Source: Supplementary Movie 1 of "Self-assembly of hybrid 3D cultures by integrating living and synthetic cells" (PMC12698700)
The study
The authors mix human cancer cells with several kinds of synthetic cells, in cultures used to grow 3D tumour models (tumoroids), and ask how the living and synthetic cells behave together. The synthetic cells used here are droplet-supported lipid bilayers (DSLBs): a silicone oil droplet core carrying a laterally mobile lipid membrane, with no adhesive ligands added to the surface.

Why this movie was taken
It is part of the work on mechanism. Separated Panc-1 cells (a human pancreatic cancer line) were put together with DSLBs under restricted-adhesion conditions, in which cells attach poorly to the dish, and imaged live. Single panel: Panc-1 cells are unlabelled and seen in bright field (grey to white); DSLBs are magenta, from a fluorescent lipid in their membrane (the exact dye is not stated for this movie). The printed clock runs from 0 h to 15 h over 16 frames, so about 1 h per frame. Scale bar 70 µm.

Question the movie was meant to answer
What do the cancer cells and the synthetic cells each do over these hours, how do they behave towards each other, and when?

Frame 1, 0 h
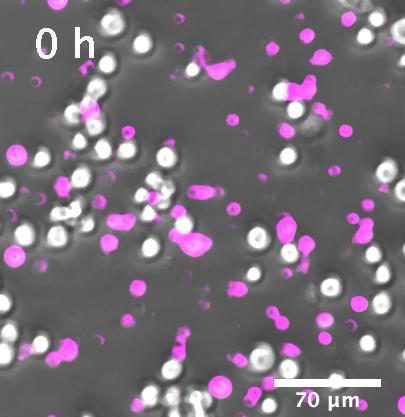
Freshly separated Panc-1 cells are sharing a dish with droplet-supported bilayers that have no metabolism or motility of their own, so any lasting organisation should come mainly from the living partner. Panc-1 cells normally spread and crawl using integrins and actomyosin, and join one another through cadherins. With substrate attachment restricted, cell-cell cohesion should gain the upper hand, as it does in tumoroid formation. The DSLBs offer a fluid lipid surface but no ligand for these receptors. The experiment therefore probes whether cells ignore them, push them out, or gather and trap them by physical means as they aggregate.

At 0 h the cells are mostly single and rounded, roughly 10–15 µm across and bright at their edges, as expected of detached cells without spread lamellae. A few already sit in small groups. DSLBs of similar or smaller size are scattered among them, some singly and some as lobed or elongated patches that are probably touching droplets, perhaps blurred by drift. Several DSLBs already abut cells, and in two places cells flank one. Because both settle at random at this density, these contacts could be chance; one frame cannot show adhesion or attraction. The populations are thus intermixed, with no large aggregate yet.

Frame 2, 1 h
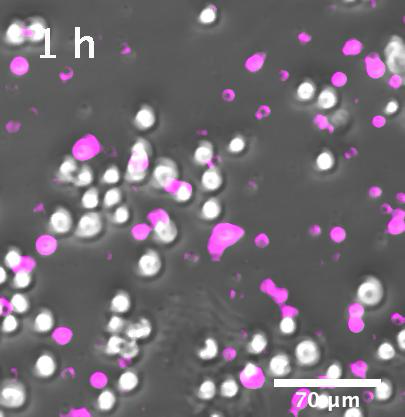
The Panc-1 cells are still suspended and being carried around with the droplets, and encounters rather than crawling probably dominate this first hour. Most cells stay round, with no spread lamellae. The few landmarks that can be matched, such as a large lobed DSLB and a trio of cells beside a droplet patch, shifted together by about 23 µm, while most individuals cannot be matched confidently across the gap. A shared displacement of unattached cells and droplets fits fluid currents or drift.

DSLBs sit between two cells in several places, but the cells are not collecting them yet: about 40% of DSLBs touch a cell at both 0 and 1 h, no more than random mixing at this density would give. A droplet held between cells could be an early step in gathering, perhaps through weak, nonspecific membrane contact, but collisions or overlap in projection would look the same. No large aggregate has formed. Whether these contacts persist will show if cells are retaining droplets.

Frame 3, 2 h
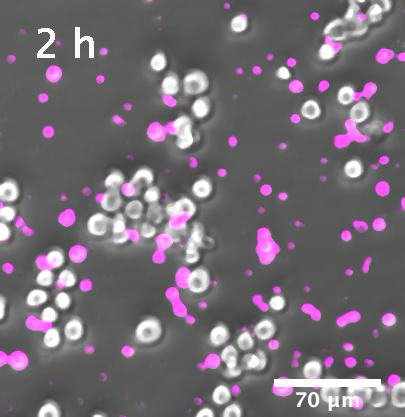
The Panc-1 cells are starting to group into loose clusters, though they are not yet cohesive. Left of centre, about ten cells now sit in a knot, many touching, where a similar number were mostly spaced apart. Some look elongated or crescent-shaped, and a nearby chain bears a rounded bulge, possibly a bleb. This suggests active cortex and early cadherin contacts, though overlap and a focus shift could mimic it.

Much of the field has drifted together by about 20 µm, so some neighbours can now be followed. A cell near the top keeps the same small DSLB on its edge, and a right-hand cell pair stays beside a DSLB group. Some contacts therefore probably last an hour, more than passing collisions, although shared drift alone could keep neighbours together.

DSLBs sit at the knot's rim and in its gaps, perhaps caught as cells gather. The right side remains rich in free DSLBs, some in lobed or branched groups, so droplets also contact one another without cells.

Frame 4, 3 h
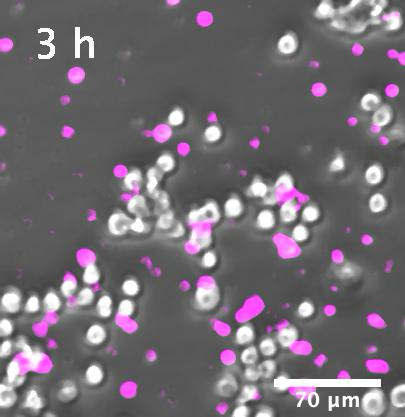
The Panc-1 cells are holding on to one another and, in some places, to DSLBs. The left-of-centre knot has survived a shared drift of about 16 µm, and its cells look more pressed together, with angular, overlapping outlines. This fits strengthening cell-cell contacts, probably cadherin and cortical tension, although overlap in projection contributes.

The clearest clue is below the knot, where what looks like the same large cell keeps its DSLB while the droplet moves from its side to its top. A pair that turns without separating suggests real attachment, which shared drift alone explains less well. Nearby, a DSLB stays wedged between the same cells, probably held by nonspecific membrane contact or by the cells enclosing it.

Several cells now surround a DSLB patch right of centre, where, allowing for the drift, no cells lay an hour ago. The large DSLB beside them only drifted, so these cells moved past the droplets, by crawling or being swept along, or settled into focus from above. Small free DSLBs look sparser there, but capture cannot be told from loss of focus. Many cells remain single and round, so aggregation is still patchy.

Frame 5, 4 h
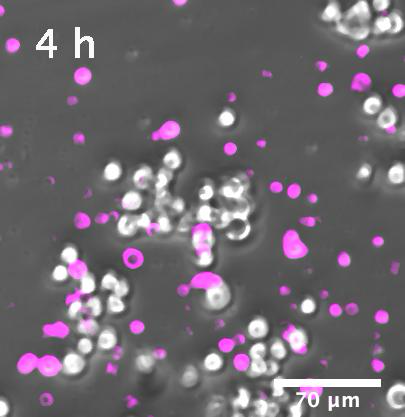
The Panc-1 cells are favouring one another over the droplets in some places. Right of centre, the cells that surrounded a DSLB patch are no longer there, and a dense, overlapping cell group has appeared about 30 µm away, against the central cells. Round DSLBs remain near the vacated spot. These are probably the same cells, drawn in by cell-cell contact after drift or weak crawling; hourly frames cannot prove it. The large DSLB next to them barely moved, so drift of the whole field does not explain it.

Other contacts hold. The central stack of alternating cells and DSLBs persists, and the large cell keeps its DSLB, now a broader cap, perhaps enlarged by a second droplet. At lower left, a DSLB apparently still touching the same cell now has two more beside it.

The DSLB-centred groups noted at 3 h right of centre and at lower left did not persist, so they were not stable captures. Without ligands, DSLBs probably stay where cells enclose them or adhere weakly, and slip free elsewhere.

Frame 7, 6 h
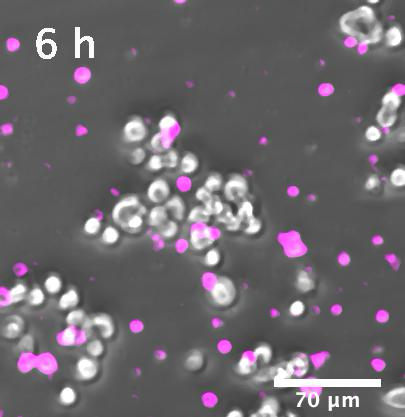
The Panc-1 cells are moving while many free DSLBs stay put, so the living partner probably drives much of the rearrangement. Isolated droplets kept their places to within about 2 µm per hour from 4 to 6 h while cells between them shifted by tens of micrometres. That argues against whole-field drift, although loosely settled cells could still be nudged by currents.

By 5 h the left and central cells had met in one nearly continuous band. By 6 h it had loosened into clumps, so cohesion is still reversible there, but the dense group against the central cells survived. Above the band, cells reached a DSLB that had stayed round at 5 h; by 6 h it lies elongated among them. This suggests that cells come to droplets and probably deform them by pushing or pulling, though overlap could exaggerate it.

A separate group near the field's upper edge has gone further. Its irregular cells at 4 h became one smooth-edged, ring-like cluster about 25–30 µm across by 6 h, with two DSLBs against its outside. Panc-1 cells can therefore compact together while leaving droplets at the rim.

The central cells and the large cell below still hold DSLBs, but the large cell's cap is smaller, so part was probably lost or turned from view. The lower-left cells have spread apart, keeping one droplet patch around a cell.

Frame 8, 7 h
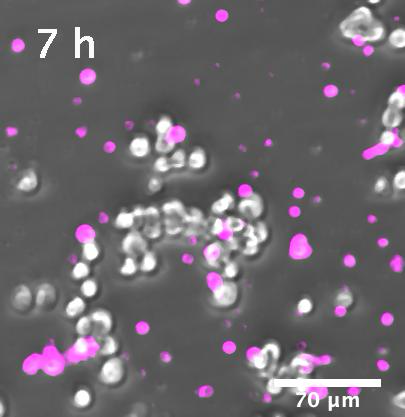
The Panc-1 cells are drawing together again and bringing held DSLBs along. Free droplets drifted only a few micrometres, whereas cells left of centre moved roughly 10 µm or more. They have closed up into an overlapping row that meets the central group, probably through cadherin contacts and cortical tension. The central cells now also reach the large cell below, linking its retained DSLB to the cluster. DSLBs still lie among the central cells.

At lower left, a cell group has shifted with its DSLB patch until that patch meets a separate droplet cluster, so cells can gather droplets by carrying them. Other cells now form a loose, gapped chain above, not yet a cohesive aggregate.

Near the right edge, an elongated DSLB patch now abuts a cell, suggesting pulling or aligned droplets. The droplet elongated at 6 h is round again, and a cell-free lobed DSLB also changed shape, so my earlier inference of deformation by cells is weaker.

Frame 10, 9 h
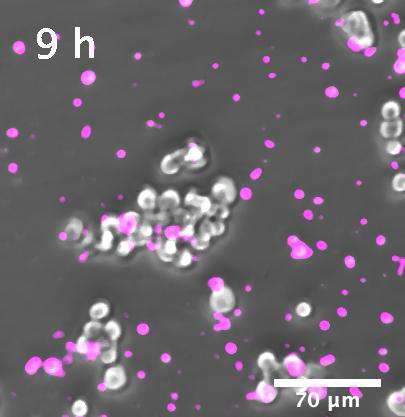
The Panc-1 cells are now joining into the field's largest aggregate and closing over DSLBs as they do. By 8 h the left row, the central group and some cells of the chain had merged, and a group above was briefly bridged to them. By 9 h this mass had become narrower and more closely packed but was still elongated, roughly 125 µm by 55 µm with its loose tail. From 7 to 9 h its right edge drew in by roughly 20 µm while free droplets nearby moved only about 2 µm per hour, so the cells are pulling together, probably by cadherin adhesion and actomyosin tension. Several DSLBs now lie among the cells; one on the left is probably the large droplet that sat at the head of the chain, brought in with it.

Capture seems to depend on enclosure. At the right rim, a large cell moved inward and left its DSLB behind, whereas the large cell below keeps its droplet but has lost its link to the aggregate. The cells above arched around a DSLB at 8 h, then bunched up and lost their bridge; that droplet's fate is unclear.

The lower-left droplet patch has separated from its neighbours, so the gathering noted at 7 h did not last. The many extra small DSLBs probably came into focus.

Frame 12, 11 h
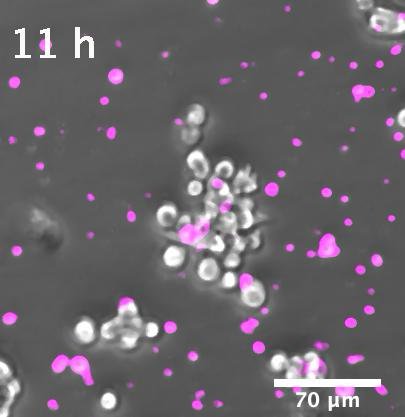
The Panc-1 aggregate is still remodelling, and it is keeping DSLBs inside as its cells change places. Free droplets shifted together by nearly 20 µm, so that much is shared drift. Beyond it, the aggregate's left flank drew in by roughly 25 µm, partly because its pale tail cells detached or left focus, and cells above joined by 10 h, probably through cadherin contacts and cortical tension. By 11 h the mass had become taller and more open, with round cells loosening at its margin, so it is cohesive but not compacted. Thin processes and a ragged cell edge suggest active protrusion or blebbing.

Inside, DSLBs now form one large patch flanked by cells, with smaller ones above. The lower edge has again reached the large cell, with its retained DSLB at the junction.

The lower-left cells did the opposite. Their DSLB patch lay among them at 9 h, hung outside them at 10 h, and was reduced to a rim cap by 11 h, as the cells tightened into a lobed cluster. Closer cell-cell contact probably squeezed the droplets out, so tightening can expel as well as trap. The lower-right cells have bunched around a DSLB. Cell-free droplets also clump, so cells are not the only cause of DSLB clustering.

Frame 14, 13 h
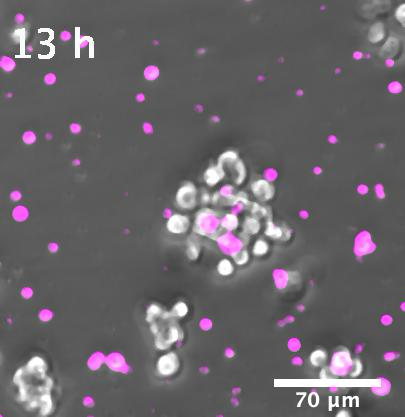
The Panc-1 aggregate is rounding up, pulling in material at its rim while keeping DSLBs inside. Free droplets drifted steadily, about 12 µm per hour. Against that drift, a DSLB that lay beside the ragged, process-bearing cell moved roughly 25 µm to reach the aggregate's edge by 12 h, then travelled with it. This suggests capture by protrusion or contractile pulling, if it is the same droplet; smaller neighbours only drifted.

Inside, one round DSLB and thin strands at 12 h became two large, compact patches, consistent with droplets being squeezed and regrouped by moving cells, or with the aggregate turning.

Below, the large cell's DSLB followed the drift as the aggregate separated from it. The cell faded while its droplet stayed sharp, so it may have died or left focus.

In the lower-left cluster, a single cell joined but the droplet cap disappeared from view. Cells at lower right now ring a large DSLB. Another cluster entering at lower left has no obvious droplets, so Panc-1 cohesion probably does not need them.

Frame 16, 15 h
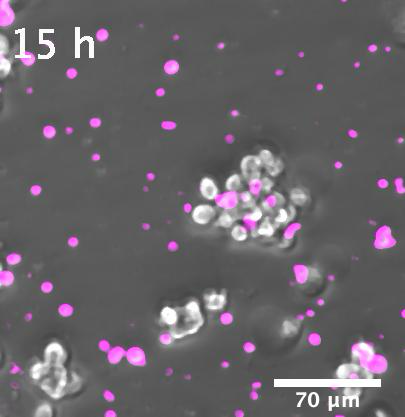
The Panc-1 cells end the movie contracting into a tighter aggregate that still holds DSLBs. Its outline shrank by about a fifth, from roughly 5,000 to 3,800 µm², while the DSLB signal inside it did not fall, so the cells packed closer without expelling their droplets. The shared drift slowed from about 7–8 to 5 µm per hour; beyond it, the lower margin drew up by roughly 13 µm, probably through cadherin adhesion and actomyosin tension. A cell at the top was sharply pointed at 14 h and gone by 15 h, so protrusions come and go.

Inside, the two large DSLB patches became several smaller ones wedged between cells, so trapping continues while positions change; turning or focus may contribute. At the right rim, a round DSLB at 14 h was apparently carried about 15 µm inward against the drift and looked bent against cells by 15 h. The lower-right group similarly gained a large DSLB that moved about 18 µm against the drift, supporting capture by cells. The droplet drawn to the upper rim by 12 h is no longer seen there, so it was buried, lost or out of focus.

Cohesion is still reversible: one ragged cell detached from the lower central cluster, which now shows a DSLB on its rim. The far-left cluster persists without obvious droplets. Most free DSLBs simply drift, so active cell gathering and enclosure best explain incorporation, with weak nonspecific contact possibly helping.

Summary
Panc-1 cells deprived of substrate attachment build a multicellular aggregate, and ligand-free DSLBs are incorporated as the cells move and close around them. At 0–1 h the cells are mostly single and rounded, and cell–droplet contacts are no more frequent than random mixing would give. Loose knots form at 2–3 h, and some cell–droplet pairs begin to persist. From 4 to 7 h, cells join and separate repeatedly, often shifting tens of micrometres past free droplets that barely move. By 8–9 h several groups merge around DSLBs. The aggregate opens and remodels at 10–11 h, then rounds up from 12 h. By 15 h it is about 80 by 67 µm, and its outline has shrunk by about a fifth since 9 h while the DSLB signal inside stayed roughly constant. Cell adhesion and actomyosin tension probably drive this, but neither is labelled. In other work PANC-1 cells express little E-cadherin, lack desmosomes and form grape-like spheres (PMC6659675), which fits the loose outline here. Incorporation is incomplete and partly reversible: many droplets remain outside, and one cluster shed its droplets as it tightened at 9–11 h.

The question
The cancer cells gather, rearrange and tighten, while most DSLBs drift passively or clump with one another. Cells initially meet droplets by chance, retain some from about 2–3 h, surround several by 9 h, and still hold DSLBs at 15 h. Movement of individual droplets by 15–25 µm against the drift at 11–15 h best supports active gathering by cells.

The movie answers the behavioural question clearly for the main aggregate (3, 6, 9, 11 and 15 h), but the mechanism only partly. Over the whole field, DSLBs touch cells only slightly more often than chance, clearest at 9 h, so strong attraction is unlikely. Gels without integrin ligands do not support mixed cell–gel aggregates elsewhere (PMC13248798), which makes physical trapping plausible here, though serum proteins could coat the droplets. Hourly single-plane images cannot separate pulling, weak adhesion and crowding, or prove full enclosure. No inhibitor, or comparison with ligand-bearing droplets, is shown.

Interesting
One large cell apparently kept a DSLB from about 3 to 11 h, outside the main aggregate for much of that time, and a faint body remains beside a droplet at 15 h. Weak membrane adhesion may hold droplets without enclosure. Confidence is moderate; micropipette pulling or flow detachment, with altered lipid charge, would test it.

A pair of DSLBs at lower left stayed in contact from about 4 to 15 h, their centres about 13–14 µm apart in most frames, without visibly merging. Their bilayers probably resist coalescence while allowing cohesion, giving a cell-independent route to clusters. Confidence is moderate; two-colour DSLBs without cells would show adhesion, lipid exchange or fusion.

Some Panc-1 groups look hollow: a cluster near the upper edge became a smooth ring by 6 h with DSLBs against its outside, and a lower cluster has an angular rim around a darker centre at 15 h. These could be early cavities, cell-in-cell events, vacuolated cells or overlap. The same clusters show that tight Panc-1 groups can hold few or no droplets, so whether a droplet ends up inside may depend on being surrounded before the cells compact. Confidence is low; confocal stacks with membrane, viability and polarity markers, plus ROCK inhibition, would separate them.

